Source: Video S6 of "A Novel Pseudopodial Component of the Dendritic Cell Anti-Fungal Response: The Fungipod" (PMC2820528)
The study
The authors expose human monocyte-derived immature dendritic cells in culture to zymosan (formalin-killed yeast particles, about 5 µm) or to live yeasts, and use light and electron microscopy to examine how the cells respond to the particles at their surface.

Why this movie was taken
It is part of the description of how cell, particle and the protrusion linking them behave over time. The authors call such protrusions, on the dorsal cell surface, "fungipods"; the particle of interest here has one attached. Single-panel, wide-field DIC time-lapse of living cells (the methods give a 60x objective and 37°C); no fluorescent marker, so grey shading reflects optical relief, not any particular molecule. No inhibitor or blocking treatment is mentioned. Clock at top left, in minutes, from 0.0 to 240.5; playback is 250 times real time. Whether 0.0 is the moment of zymosan addition is not stated. Scale bar (lower right) 10 µm.

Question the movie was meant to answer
Over several hours, what happens to the shape of the protrusion, to the position of the particle attached to it, and to the neighbouring cell surface, and are any changes related in time?

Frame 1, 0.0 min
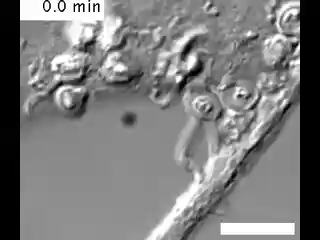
Monocyte-derived immature dendritic cells sample their surroundings and capture microbes. Zymosan is a killed yeast wall that displays β-glucan and mannan, which dectin-1 and the mannose receptor are known from other work to recognise. Binding usually prompts actin to remodel the membrane into a phagocytic cup that engulfs the particle. A fungipod is a different outcome, a protrusion that springs from the dorsal surface beside the bound particle; in stained fungipods elsewhere in this study, F-actin fills the shaft. With no blocker reported, the movie follows one such particle and protrusion for four hours to ask whether its shape, the particle's position and the nearby membrane change together.

At clock zero the response is already under way. The cell has a broad, uneven body and a thick, rough-surfaced process extending from it. Several rounded bodies about 5 µm across, the size expected of zymosan, lie on or in the cell near the base of this process. One at the cell margin adjoins two smooth bands, each roughly 1 µm wide and 5 µm long, that reach toward the process; these are candidate fungipod or membrane folds. A thick ridge beside another compact body on the cell is a second candidate. A single DIC plane cannot settle which is the fungipod, or which particles are internalised; later movement should help.

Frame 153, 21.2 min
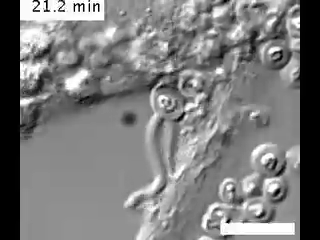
The links hanging from the particle at the cell margin now stand out as the fungipod. They persist and grow, whereas the thick ridge suggested earlier is gone by about 3 min, so it was probably a passing fold. The longer strand goes from 5–7 µm to about 10 µm in the first two minutes, probably by unfolding into focus. It then lengthens more slowly, at about 0.2 µm/min, to about 14 µm by 21 min at near-constant width. It bows gently until about 11 min. Its bend lies 7–8 µm from the particle at 12.1 min, jumps to about 4 µm by 12.6 min, then slides from about 6 to 8 µm between 20.0 and 21.2 min. Shifts of 2–4 µm within about a minute, in both directions, are too quick for growth at the contact and fit the swinging of a flexible strand.

The particle stays at the margin, beside its neighbour, and moves about 5 µm with the cell, so carriage fits better than engulfment. Meanwhile the process broadens and flattens, and its edge ruffles as the sharp bend appears, a coincidence that does not establish cause. A loose particle near the strand at 7 min is not retained, while others gather beyond the process.

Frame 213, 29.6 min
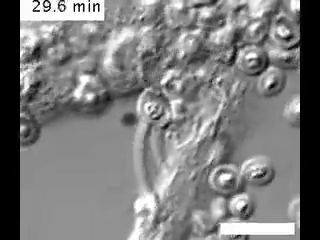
The fungipod keeps holding the particle at the cell margin while its far end flexes. The thick strand straightens by about 22.5 min, then kinks sharply at 25.4 min, with a thin thread linking its tip back to the process. The outer part then blurs out of focus, and by 29.6 min a gently bowed strand runs about 10 µm to a bright knob on the process edge. The far end may have folded into that knob or tilted out of plane, so this shortening need not be loss of material.

The kink at 25.4 min lies nearer the particle than the bend at 21.2 min, again as expected of a swinging, flexible strand and not of a bend carried outward by growth.

The particle moves about 2 µm along with its strands, still without engulfment. The adjacent cell body raises a brief ridge at 22.5 min and a curved fold by 29.6 min, probably actin-driven ruffles. Neither coincides clearly with the kink.

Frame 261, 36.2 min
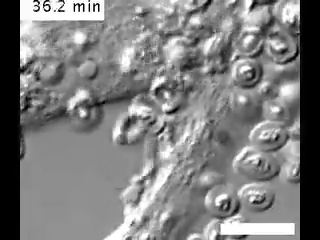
The fungipod is flexing and folding far faster than it grew, yet it stays attached to its particle. Until 30.4 min the thick strand still bows toward the process. By 31.7 min it has swung outward, ending about 6 µm from the particle in a bright knob, with a faint line running back to the process. The knob is probably where the strand turns along the optical axis. By 35.1 min a loop 5–7 µm across lies beside the process, and by 36.2 min a tighter coil sits against the particle. That much strand in the loop supports the earlier suggestion that apparent shortening was folding rather than loss. A flexible strand pushed by medium or pulled at a tether would do this, as would active bending; DIC cannot separate them.

The particle shifts only about 1 µm before the coil partly obscures it, with no sign of engulfment, and the second strand still spans to the process. The cell-body fold is gone by 30.4 min, before the swing, so no clear coupling appears.

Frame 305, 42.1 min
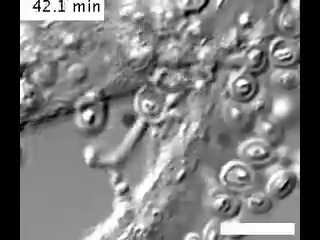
The fungipod unfolds again while staying attached to its particle, so its curling is reversible. After the coil at 36.2 min, only a knob shows beside the second strand, then a short rod with bright ends at 38.4 min and another loop at 39.2 min. It hangs from the particle again by 41.2 min and has swung outward by 42.1 min: about 7 µm of straight shaft, a bend, then about 3 µm to a bright tip. That length, regained within about three minutes, supports folding and tilting over loss and regrowth. The straight shaft suggests some stiffness, probably from bundled actin.

A beaded thread connects the outer strand region toward the process, where the edge has flattened. It could be a membrane tether pulling on the bend. The second strand has become faint, perhaps partly because focus changed.

The particle shifts about 1 µm toward the cell body without visible engulfment. Ruffles flare and fade on the cell body throughout, whether the strand is looped or straight, so they show no clear coupling.

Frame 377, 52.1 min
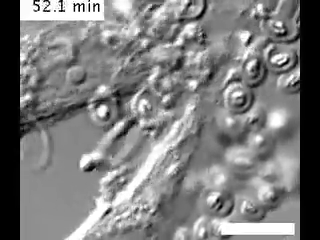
The fungipod keeps swinging through the medium without clearly lengthening its thick shaft, so its growth has probably slowed. At 43.8 min it spans about 14–15 µm with a hooked end, and by 45.4 min it looks like a short stub. At 46.3 min it opens into an angle, with about 11 µm of thick shaft followed by about 7 µm of thin strand running to the process. It is an S-curve of about 14 µm at 47.1 min, a mere bright dot at 48.8 min, and a stiff-looking rod of 8–9 µm by 52.1 min. Such quick recovery fits tilting along the optical axis.

No obvious thread holds the stub at 45.4 min, yet the thin strand is plain a minute later, so the link is intermittent or often out of focus and pulling by a tether stays possible. In stained fungipods elsewhere in this study, F-actin fills the thick shaft and only faintly marks a thin terminal thread, which would suit a stiff shaft ending in a membrane tether. The second strand is visible again, so its earlier fading was not loss.

The particle shifts less than 1 µm and is not visibly engulfed. Its neighbour at the margin moves about 2 µm closer, probably carried by the cell surface. The process narrows to a sharp ridge, while a ring-like ruffle, perhaps a macropinocytic cup, appears on the body at 43.8 min and is gone by 47.1 min; neither tracks the swings. From about 46 min a fainter strand also swings at the margin farther along the body, perhaps another fungipod.

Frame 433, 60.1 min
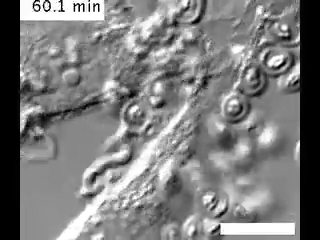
The fungipod bends into tighter, more varied shapes while the particle stays attached. At 53.4 min the thick strand arcs about 13 µm to the process edge, with the shorter second strand arched beside it. A strand crosses toward the process at 55.1 min, a 3–4 µm hook lies against the particle at 57.6 min, and by 60.1 min a zigzag of roughly 14 µm, including a faint part near the particle, nearly reaches the process. Total length is therefore probably unchanged. Two or more sharp turns show local compliance, so any stiffening actin core is probably discontinuous or readily bent. Strand identity becomes uncertain where they cross.

The particle moves 1–2 µm away from the cell body. The smooth ring around it also surrounds particles lying away from the cell, so it is not evidence of engulfment. Its neighbour disappears from the margin within half a minute at about 56.6 min; uptake would be unusually quick, so release or displacement out of focus is likelier. The process keeps its sharp ridge throughout, with no clear coupling to the bending. The fainter strand farther along the cell margin keeps swinging too, as an arc at 54.3 min and a square-cornered loop at 60.1 min.

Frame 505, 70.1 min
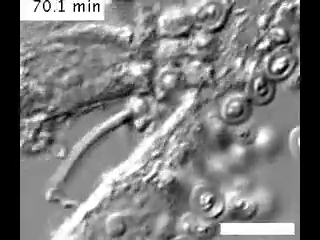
The fungipod has unfolded to its longest visible extent so far while still attached to its particle. The zigzag loosens by 61.8 min and becomes a smooth arc of 11–13 µm at 63.5–66.8 min, then a straight rod with a hooked end at 68.5 min. By 70.1 min a gently bowed shaft runs about 16 µm, followed by a thin, beaded segment of about 4 µm to the process. This exceeds the earlier 14–15 µm, so growth may have resumed, but folded or tilted length could now be fully displayed; shaft and thin strand together already reached about 18 µm at 46.3 min. The long smooth shaft suggests fairly continuous stiffness, probably from bundled actin, so the discontinuous core suggested earlier is less likely.

At 68.5 min the rod swings toward the cell body while a separate fragment stays by the process, so their link is intermittent or partly out of focus. The particle shifts only about 1 µm, without visible engulfment, as the cell-body margin extends alongside it. A dorsal ridge, probably a ruffle, appears by 66.8 min and enlarges during the extension, one coincidence that does not show coupling.

From about 64 min a round body 2–3 µm across stands out in a smooth, granule-poor part of the process. A similar body lies in the cell body, and each resembles a nucleolus, so the process may belong to a second cell.

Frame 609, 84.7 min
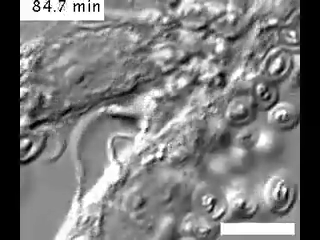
The fungipod first holds a bowed shape, then its tip, its base and the membrane around the particle reorganise in sequence within about two minutes. Until 82.2 min the shaft keeps a smooth arc, mostly 14–16 µm long though briefly about 12 µm at 73.9 min, flexing mainly at the tip that reaches toward the process. This supports a fairly stiff shaft, probably of bundled actin.

A thin curved fold hugs the particle's cell-body side from 81.4 min. The outer part of the fungipod then breaks into segments and thins to a thread by 82.7–83.5 min. An angular loop rises from the process edge at 83.9–84.3 min, perhaps the second strand, while the particle and its ring are still clear. Only at 84.7 min does rough membrane hide the particle and bridge the cell body to the process. By then the shaft leaves the particle site nearly straight, turns sharply and tapers to the process. Its path, about 19 µm including the thin end, matches the 20 µm total at 70.1 min, so reshaping is likelier than growth.

This is the closest coincidence yet between protrusion, particle and membrane changes, and the fungipod's outer end changes before the cover appears. Sequence alone does not show cause. An actin-driven ruffle could be covering the particle or starting to engulf it.

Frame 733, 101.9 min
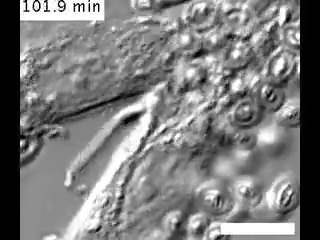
The fungipod settles into a sustained form, flexing less than before while its base becomes part of a new membrane junction. The rough cover is brief: by 85.6–87.3 min the particle and its ring show again at the same place, so it was a passing ruffle and not engulfment, and the angular loop has gone too. The process edge then extends to the fungipod base by about 95 min as a smooth ridge, which persists while the cell-body margin straightens, suggesting membrane under tension.

The thick shaft stays bowed until 98.9 min, its thin end variously continuous with the process or broken into beads, as a stretched membrane tether might be. By 101.9 min the shaft is about 15 µm long and nearly straight beyond a bend at its base, with one bead beyond its tip. Release of a stiff, probably actin-supported shaft could explain this, although it stayed bowed when the link looked broken at 96.0 min.

The particle shifts only about 1 µm before the advancing ridge obscures it between about 91 and 95 min, so it is probably still at the fungipod base. The rounded body about 6 µm farther inward is a deeper neighbour that was already visible beside it at 83.9 min. The ridge could be covering the particle or merely crossing in front of it.

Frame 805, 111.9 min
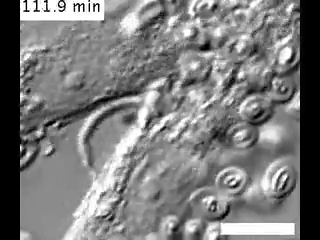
The fungipod bows again and stays attached at both ends as it curves more tightly. Its shaft, nearly straight at 101.9 min, is an arc by 103.5 min with its tip back at the process. By 111.9 min the shaft still measures about 15 µm, but its ends have drawn from about 15 to 12 µm apart. This indicates bending at constant length, not growth or shrinkage, in a shaft probably held smooth by bundled actin. The arc persists at 108.6–110.2 min, when the blunt tip shows no clear thread to the process, so pull from a tether cannot be the whole explanation; contact or built-in curvature may help hold it.

The base barely moves, and no particle can be recognised there, so engulfment remains unresolved. The smooth ridge of the process roughens by 110.2 min, and the cell-body margin loses its straightness by 111.9 min, suggesting eased membrane tension. Both follow the re-bowing, so neither started it. A curved fold, probably a ruffle, rises at the far side of the cell body at 108.6 min and becomes compact.

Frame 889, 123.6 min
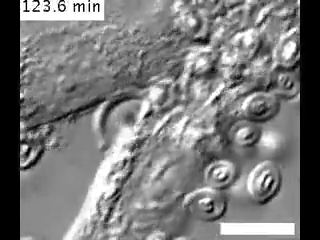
The fungipod draws in closer to the cell, and its visible shaft starts to shorten. It stays bowed at about 13–14 µm until about 119 min, then falls to about 11 µm by 121.4–123.6 min, as its ends draw from about 12 to 8–9 µm apart. Its tapered tip now meets the process about 3 µm nearer the base. Bending alone would preserve length, so constant-length bending no longer explains everything. The inner part of the shaft now runs along the cell-body margin, so part of it may be lying against or under that edge; actin disassembly, membrane withdrawal or tilting could also shorten it.

The cell-body margin sharpens into a straight edge late in the interval and the process ridge becomes smoother, perhaps as tension returns. The far fold lengthens, then disappears by 123.6 min, while a lacy ruffle spreads and shrinks along the margin, so the contraction has no single membrane counterpart.

A compact body takes shape at the fungipod base from about 118 min, where the ridge had hidden the particle, while the deeper neighbour remains separately visible. It is therefore probably the original particle, still held at the junction. DIC cannot show whether it is engulfed.

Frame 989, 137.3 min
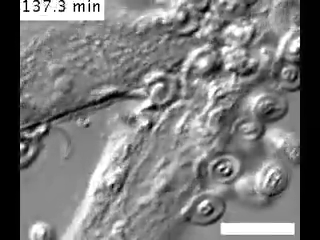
The fungipod now disappears in steps while its inner part merges with the cell-body margin. Its arc is still about 11 µm long at 126.1 min, with the inner stretch lying along the margin. The tip then breaks into beads and separates from the process by about 129 min, and the part standing free of the margin falls to about 4–5 µm by 130.6 min. Only a rough stub remains at 133 min, a faint one at 135.3 min, and none is recognisable at 137.3 min. This supports the shortening suspected earlier. Actin disassembly with membrane reabsorbed into the cell could cause it, but the shaft may also have collapsed onto the margin or been overrun by it.

The cell-body margin straightens across the old base and ends beside the rounded body there, now clearer and nearly stationary. It is probably the original particle, held at the junction; DIC cannot show whether it is engulfed. A deeper particle gains a clearer curved fold along one side, perhaps a phagocytic cup, but no closure is visible.

Farther along the margin, the faint strand beside another particle keeps changing shape, as a short rod at 129.4 min, a loop at 134.0 min and a thin arc of about 4 µm at 137.3 min. Its long presence there makes a separate protrusion likelier than a shed fragment.

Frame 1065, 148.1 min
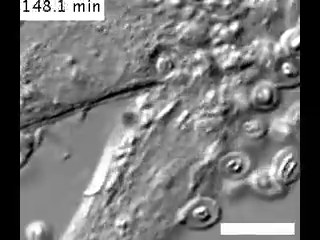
The cell now draws the rounded body at the old fungipod base inward, the first sustained inward movement since the protrusion disappeared. The body, probably the original particle, stays almost still until 139.4 min, then moves about 3 µm deeper by 146.1 min, roughly 0.5 µm/min, and stops. The deeper neighbour barely moves, so this is not a shift of the whole field. The cell-body margin reaches its outer side at 142.8 min and runs past it by 144.5 min, leaving it behind a smooth edge. Withdrawal of the fungipod therefore came before the particle's inward movement, which fits late engulfment, probably by actin and myosin. Its broad surrounding ring also disappears, but a focus shift could contribute, and transport over the dorsal surface remains possible.

The fungipod does not reappear, which makes brief defocus a less likely reason for its loss. The curved fold beside the deeper particle is gone by about 142.8 min; a cup could have closed or a ruffle retracted. The thin curved strand farther along the margin is out of view at 146.1 min but back with a bright tip by 147.8 min, as a swinging protrusion would be.

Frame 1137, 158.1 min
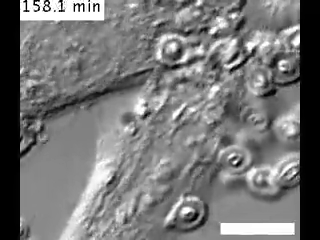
The cell is not visibly drawing the rounded body any deeper. The body moves about 2 µm, mostly after 153 min, but the nearby cell-body margin recedes by a similar amount, so they stay about 2 µm apart. Shared displacement, probably from cortical actin and myosin contraction, explains this better than inward transport.

Its broad ring returns by 153.1 min, making it resemble the surface particles again. This weakens the earlier reading of ring loss at 148.1 min as support for engulfment: the body may have lain on the dorsal surface out of focus, although an internalised particle could also look different as its depth changes. By 156.5 min a short, ridge-bounded extension, probably a membrane fold, joins it to the rough surface nearby, but the long fungipod does not reappear.

Meanwhile the margin broadens from a sharp line into a band, and the process spreads a thin, concave sheet into the gap by 158.1 min. These changes accompany the displacement without establishing that either drives it.

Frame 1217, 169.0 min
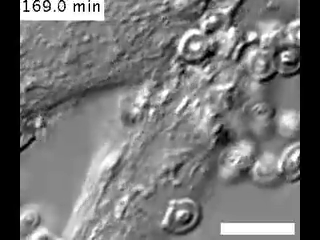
The cell does not rebuild the long fungipod, and the particle probably left from it abruptly loses its ring. At 159.5–159.9 min the small ringed body lies beside a broader arch, where the short extension had been, so two bodies are present. By 160.3 min the ringed body has become a rough patch at the same site, and by 162.0 min a low, faint mound about 1 µm away that stays nearly still to 169.0 min. Other particles keep their contrast, so the change is local. The particle could have been engulfed, which would bring it under membrane and into cytoplasm, or it could have tipped out of the focal plane.

Over the same half-minute the arch sharpens into a single large ring about 3 µm from the first body, which then moves only about 1 µm. It is probably a second particle, and the short extension was probably part of its outline.

The sharp end of the cell-body margin softens after 159.8 min, and rough membrane fills the junction with the process, perhaps as tension eases. Dorsal ridges on the process form and dissolve within minutes, probably actin-driven ruffling. A particle farther along the process loses the pointed membrane tail beside it by 167.3 min, probably a small fold retracting, with no evident link to the junction.

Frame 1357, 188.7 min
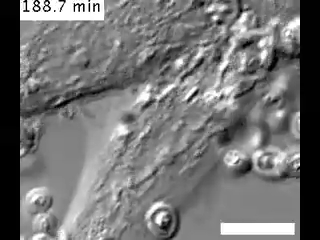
The cell does not regrow the long fungipod; its activity shifts to the membrane around other particles and beside the old base. The low mound at the first particle's site gains relief from about 171 min and moves about 2 µm farther into the cell body by 188.7 min, slowly and without regaining a ring. That suits a particle beneath the surface, but a vesicle or fold would look similar.

The second, ringed particle moves less than 1 µm until 175.7 min, then loses its bright ring within about a minute. It is a faint, wider oval about 2 µm farther over the cell body at 179.0 min and cannot be recognised by 182.0 min. The rest of the field stays sharp, so engulfment by actin-driven membrane or movement of this particle out of the focal plane could explain it.

Near the particle cluster, folds form by 172.3 min and largely fade by 179.0 min. Between 185.4 and 188.7 min, ridges enclose compact bodies in an area about 7 µm across, perhaps actin-driven ruffles converging on zymosan, with no proven closure.

A thin, concave sheet also spreads gradually between the process and the sharpened cell-body margin, suggesting lamellar extension under tension. The separate particle on the process moves 2–3 µm yet keeps its ring, probably carried with the surface. None of these changes shows clear coupling to the fungipod's earlier loss.

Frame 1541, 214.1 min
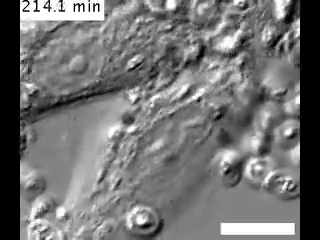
The cell still does not rebuild the long fungipod, and keeps remodelling its dorsal membrane instead. The ridges around the particle cluster lose their enclosing shape by 192.9 min, become parallel folds by 197.1 min and a diffuse band by 201.6 min. They were therefore probably passing actin-driven ruffles rather than a stable cup, although uptake of some bodies cannot be excluded.

On the process, a wavy ridge about 11 µm long appears at about 209 min and is gone by 214.1 min. With no particle clearly attached, a dorsal ruffle is likelier than a new fungipod.

The low mound inside the cell-body margin sharpens by 192.9 min into a compact oval body about 2 µm long and moves about 2 µm toward the probable nucleus, where a nucleolus becomes clearer. The body is continuous with the mound that replaced the first ringed particle, so it may be the original particle, now internal and without a ring. The link is weakest at about 160–162 min, when the ring vanished, so a vesicle cannot be excluded. The ringed particle on the process moves about 2.5 µm as nearby surface features shift the same way, again suggesting carriage.

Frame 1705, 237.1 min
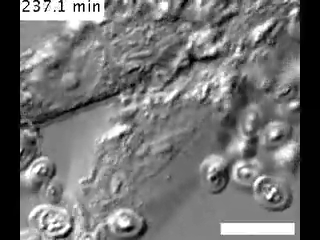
The cell still forms no new long fungipod; instead its dorsal membrane and contents rearrange around the old junction. A dark crease between the cell body and the rough bridge sharpens from about 218 min and remains at 237.1 min, as the cell-body margin tightens to a thin, straight line. Cortical actomyosin tension could produce both. On the process edge, a bright fold lengthens to about 4 µm and persists, while fine ridges at 229.6–233.3 min mostly fade, consistent with ruffling.

The ringed particle drifts about 2 µm, and the outer cluster moves similarly, while an oval body in the process stays nearly still. The process is therefore not moving as one unit; surface-bound particles may slide over a steadier interior.

The nucleolus shifts about 2 µm toward the margin after 222 min, probably with its nucleus. The compact oval body in the cell body moves less than 1 µm and so does not simply follow it. It dims after about 232 min as folds rise beside it, but remains recognisable at 237.1 min. If it is the original particle, it has stayed inside the cell-body margin without a ring, as an internalised particle might.

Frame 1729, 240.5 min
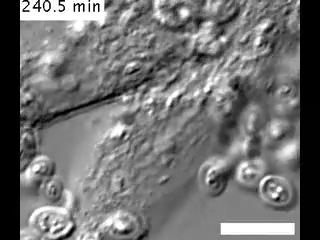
The cell leaves the old long fungipod unbuilt, but a short, mobile protrusion now appears beside the particles at the edge of the process. A curved strand about 3–4 µm long at 237.5 min becomes a rod reaching toward the process at 239.1 min, a compact knob at 240.0 min and a curve again by 240.5 min. This quick swinging resembles the first fungipod and makes a small new one possible. Its attachment is unclear, so a flexible membrane fold also fits.

The dark crease at the bridge softens from 238.3 min, and lengthwise ridges stand out by 240.5 min, perhaps actin-rich folds. The compact oval body inside the cell-body margin brightens again at its 237.1 min position as the nucleolus fades, so its dimming was a change of depth, focus or overlying folds and not loss.

The movie therefore ends with the long fungipod gone, the original particle probably inside the cell body as this compact, ringless oval, and no consistent coupling to ruffling. DIC alone cannot prove the uptake.

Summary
Dendritic cells recognise zymosan glucans and mannans through receptors such as dectin-1 and the mannose receptor, and usually engulf it. Here a cell first kept a particle at its margin beside a fungipod, probably actin-supported.
- 0–21 min: The thicker of two strands at the particle unfolded to about 10 µm within two minutes, then grew to about 14 µm, while the particle travelled with the cell margin.
- 21–70 min: The fungipod bent, looped and unfolded within minutes, showing a flexible structure rather than repeated loss and regrowth. It reached about 16 µm plus a thin 4 µm end. A fainter strand swung elsewhere on the margin from about 46 min.
- 84.7–111.9 min: Rough membrane covered its base for about a minute. The particle then showed again, until a ridge of the process hid it at about 95 min. The shaft, about 15 µm long, straightened and re-bowed.
- 112–137 min: The shaft shortened visibly after about 119 min, merged with the cell-body margin and disappeared, while a rounded body, probably the same particle, emerged at its base.
- 137–240.5 min: The long fungipod did not return. The particle moved inward from 139 to 146 min and abruptly lost its ring at 160.3 min. A low mound at its site became a compact oval body inside the cell body that lasted to the end. A second ringed particle nearby faded at about 176–177 min. Ruffles and a concave sheet remodelled the junction, and a short mobile strand appeared beside other particles at the end.

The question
The movie answers this in large part. The fungipod lengthened, bent reversibly, then shortened and vanished (0.0, 52.1, 111.9 and 137.3 min). Its particle moved several micrometres with the margin early, then only slightly while the fungipod lasted, and stayed at the base apart from periods of cover. It moved about 3 µm inward only after the fungipod vanished (139–146 min). The loss of its ring at 160.3 min, with other particles unchanged, and its probable persistence as a ringless oval suggest late uptake. The link at 160–162 min is the weakest step, and DIC cannot prove internalisation. The neighbouring surface ruffled throughout. At 82–85 min the fungipod's outer end changed before the base was covered, and the margin tightened as the shaft merged with it, but one cell without repeated coupling cannot establish a causal link.

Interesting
1. Slow length change, fast bending. After the first two minutes the shaft grew at about 0.2 µm/min yet re-formed its shape within minutes, then curved at near-constant length at 111.9 min. Separate processes may set length and shape; another fungipod in this study coils into a helix while projecting into the medium, so bending need not come from a tether. I am fairly confident of the contrast, less so of true length. Three-dimensional imaging of labelled actin and membrane, with photobleaching, could locate assembly and test whether bending is passive.

2. A thin, beaded end reaching the process. Seen at 42.1, 46.3 and 70.1 min and again near 98.9 min, it could be a membrane tether bridging two cell regions, or two cells if the process is a neighbour. Stained fungipods in this study have an actin-filled shaft and, in one case, a faint thin thread at the tip. Confidence is moderate, because the link was intermittent and focus varied. Membrane dye, laser cutting and correlative electron microscopy could test continuity and tension.

3. Different motion of surface and interior. Near 237.1 min, outer particles drifted about 2 µm while an oval body in the process stayed nearly still. Surface particles may ride cortical flow over a steadier interior. Confidence is low to moderate, since depth is unknown. Tracking in three dimensions, with an outside-only particle label and myosin inhibition, would test this.

4. Uptake long after the fungipod. The particle's ring vanished about 25 min after the fungipod did, within half a minute. The fungipod may hold a particle until engulfment becomes possible. Confidence is low to moderate; an outside-only particle label would time entry directly.

